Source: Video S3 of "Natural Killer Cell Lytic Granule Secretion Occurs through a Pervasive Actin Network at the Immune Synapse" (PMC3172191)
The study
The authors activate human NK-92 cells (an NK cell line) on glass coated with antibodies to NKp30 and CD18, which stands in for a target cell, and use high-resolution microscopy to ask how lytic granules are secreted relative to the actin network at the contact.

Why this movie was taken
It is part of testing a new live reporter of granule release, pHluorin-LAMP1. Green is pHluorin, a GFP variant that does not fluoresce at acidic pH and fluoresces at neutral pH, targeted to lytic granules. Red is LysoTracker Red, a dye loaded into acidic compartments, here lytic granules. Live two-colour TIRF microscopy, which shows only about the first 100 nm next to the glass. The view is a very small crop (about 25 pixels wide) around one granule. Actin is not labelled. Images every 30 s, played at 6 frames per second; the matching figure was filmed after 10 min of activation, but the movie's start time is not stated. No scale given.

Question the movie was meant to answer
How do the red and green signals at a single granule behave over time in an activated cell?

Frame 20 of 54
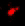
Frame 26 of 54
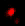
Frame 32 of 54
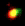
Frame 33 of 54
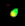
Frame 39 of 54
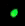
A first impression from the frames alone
LysoTracker surges as pHluorin-LAMP1 lights, then mostly collapses within one image. Seen: after a long decline, the LysoTracker footprint in frame 32 becomes much larger, with a saturated core and a surrounding haze absent in frames 29-31. pHluorin appears in the same image. By frame 33 most LysoTracker and all the haze are gone. The neighbouring acidic compartment does not brighten, so illumination did not simply rise. Known: neutralisation should remove LysoTracker, and TIRF brightens anything drawn closer to the glass. Inference: the granule may have been pulled hard against the membrane as it fused, densely loaded dye may have dequenched as it diluted, dye may have been caught leaving into the cleft, or a second acidic granule may have arrived. If the channels were taken one after the other, the LysoTracker image could precede the pore.

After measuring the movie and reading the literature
Granule dye brightens once as the granule opens
In one filmed killer-cell granule (1 of 4 openings that could be traced in two movies), the acid dye became about 2.5 times brighter in the image where the release reporter lit, then lost about three quarters within 30 seconds; the cause was not tested, though movement towards the glass is the likeliest.

What could not be tested comes first: granule height, channel order and anything faster than 30 s. The cause is therefore open, and the only comparable events, three in S4, did not surge.

A lytic granule is acidic, so it holds LysoTracker and keeps pHluorin dark. When it opens, pHluorin should light and the dye should go. In this granule the dye first gets brighter. Red is 7,608 in frame 31, 20,738 in frame 32 and 6,218 in frame 33, 5.1 SD above the earlier trend. After crosstalk subtraction this is a 2.5x rise and a 74% fall. The neighbour falls and stays put, so it is neither lamp nor drift. Saturation blurs the size.

The large hazy look is not special to fusion: frames 5 and 18, without pHluorin, are as bright and as wide. The haze is therefore poor evidence of dye escaping. The red spot also jumped about 2 px and then stopped. Remaining dye faded with a time constant near 70 s, so loss was not instantaneous; a restricted pore is one possible reason (inference).

S4 has three pHluorin onsets with a traceable red granule. Two show red and green together; none surges, at one-minute sampling. The surge count is thus 1 of 4. Doublings among established spots are rare: 9 of 322 in S4 and 4 of 93 in S2, some from neighbours moving in. Two S2 spots brighten and vanish, but without a release reporter.

The likeliest reading, about 40%, is that the granule came nearer the glass as it fused, with red exposed before the dye left. Against it, sideways steps in frames 1-31 did not predict brightening (r = -0.17), and two spots fit frame 32 somewhat better than one ellipse. A second granule is therefore about 25%, although neither fitted spot sits where the first granule was and none was visible beforehand. Dequenching, about 15%, has timing only. Channel order is not stated.

The paper prints this image in Figure 3B but describes only a red-to-green shift. Transient brightening at fusion is known: FITC-dextran lysosomes, explained by approach and dequenching (PMC439782), and a granzyme B-mCherry granule in a CTL (PMC4546685). What remains new is one example with LysoTracker in an NK-92 cell. For this event, LysoTracker brightness in the first green image should not be read as dye content.

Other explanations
1. A second acidic granule arrived or the pair fused (about 25%). For: the free two-spot fit is better (AIC lower by about 51, but pixels are codec-correlated, so overstated; spots at 11.5,14.0 and 13.5,10.6). The footprint grew right and down while its left edge held. In S4 frame 17 a granule fuses within one or two images of arriving. Against: neither fitted spot lies at the frame 31 position (10.4,11.9); a fit pinned there with a common width gave it zero amplitude. No second object is resolved in frames 28-31.

2. Dequenching of concentrated dye as the pore opens (about 15%). For: timing; known for FITC-dextran. Against: 0 of 3 S4 onsets; LysoTracker is expected to be lost on neutralisation (established knowledge). A subsecond event cannot be tested at 30-60 s.

3. Dye caught leaving into the cleft (about 8%). For: a faint rightward red and green fringe in frame 32. Against: the skirt is no wider than in frames 5 and 18 without pHluorin.

4. Local refocusing, display clipping or codec (about 12%). Saturation and chroma blocks distort size and shape. Lamp jump, drift and crosstalk are excluded as the cause; local refocusing is not separable from approach.

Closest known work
Nearest by mechanism: PMC439782 (passages opened). Fusion of FITC-dextran lysosomes in fibroblasts shows 'a transient increase followed by a decrease', ascribed to approach to the coverslip and dequenching at pore opening. Different dye, cell and 5-10 frames/s.

Nearest by organelle: PMC4546685 (passages opened). A granzyme B-mCherry lytic granule in a human CTL 'increased briefly' in TIRF as it fused, then disappeared leaving a cloud. Different label, no pHluorin, faster imaging.

What is left as new: one slow, saturated example with LysoTracker in an NK-92 cell.

PMC7273742 (passages opened): CTL fusion by rapid red loss and a cloud; no surge found in the passages. PMC3831147 (passages opened): review citing complete and incomplete NK granule fusion, relevant to the residual dye. PMC5835143 (passages opened): same reporter and LysoTracker in NK92; no surge in the passages. PMC5995607 and PMC3494098 (opened): nothing relevant found.

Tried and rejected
Lamp jump and stage drift: neighbour falls and stays put. Bleed-through: 0.12 of green, removes only about 9% of frame 32 red. Same spot merely brighter: rms 66. Haze unique to fusion: no, frames 5 and 18 match. Sideways motion as a proxy for approach: failed, r = -0.17. First two-source fit degenerate; bounded refit favours two spots modestly but not the old granule plus a newcomer. The surge detector does find rises in S2 and S4; the three S4 onsets were measured directly and all fell, but n is small at 60 s. S2 brighten-and-vanish spots (frames 34, 41) have no release reporter. Literature searches for LysoTracker flashes gave no direct match; a search for the NK two-modes paper did not return it.

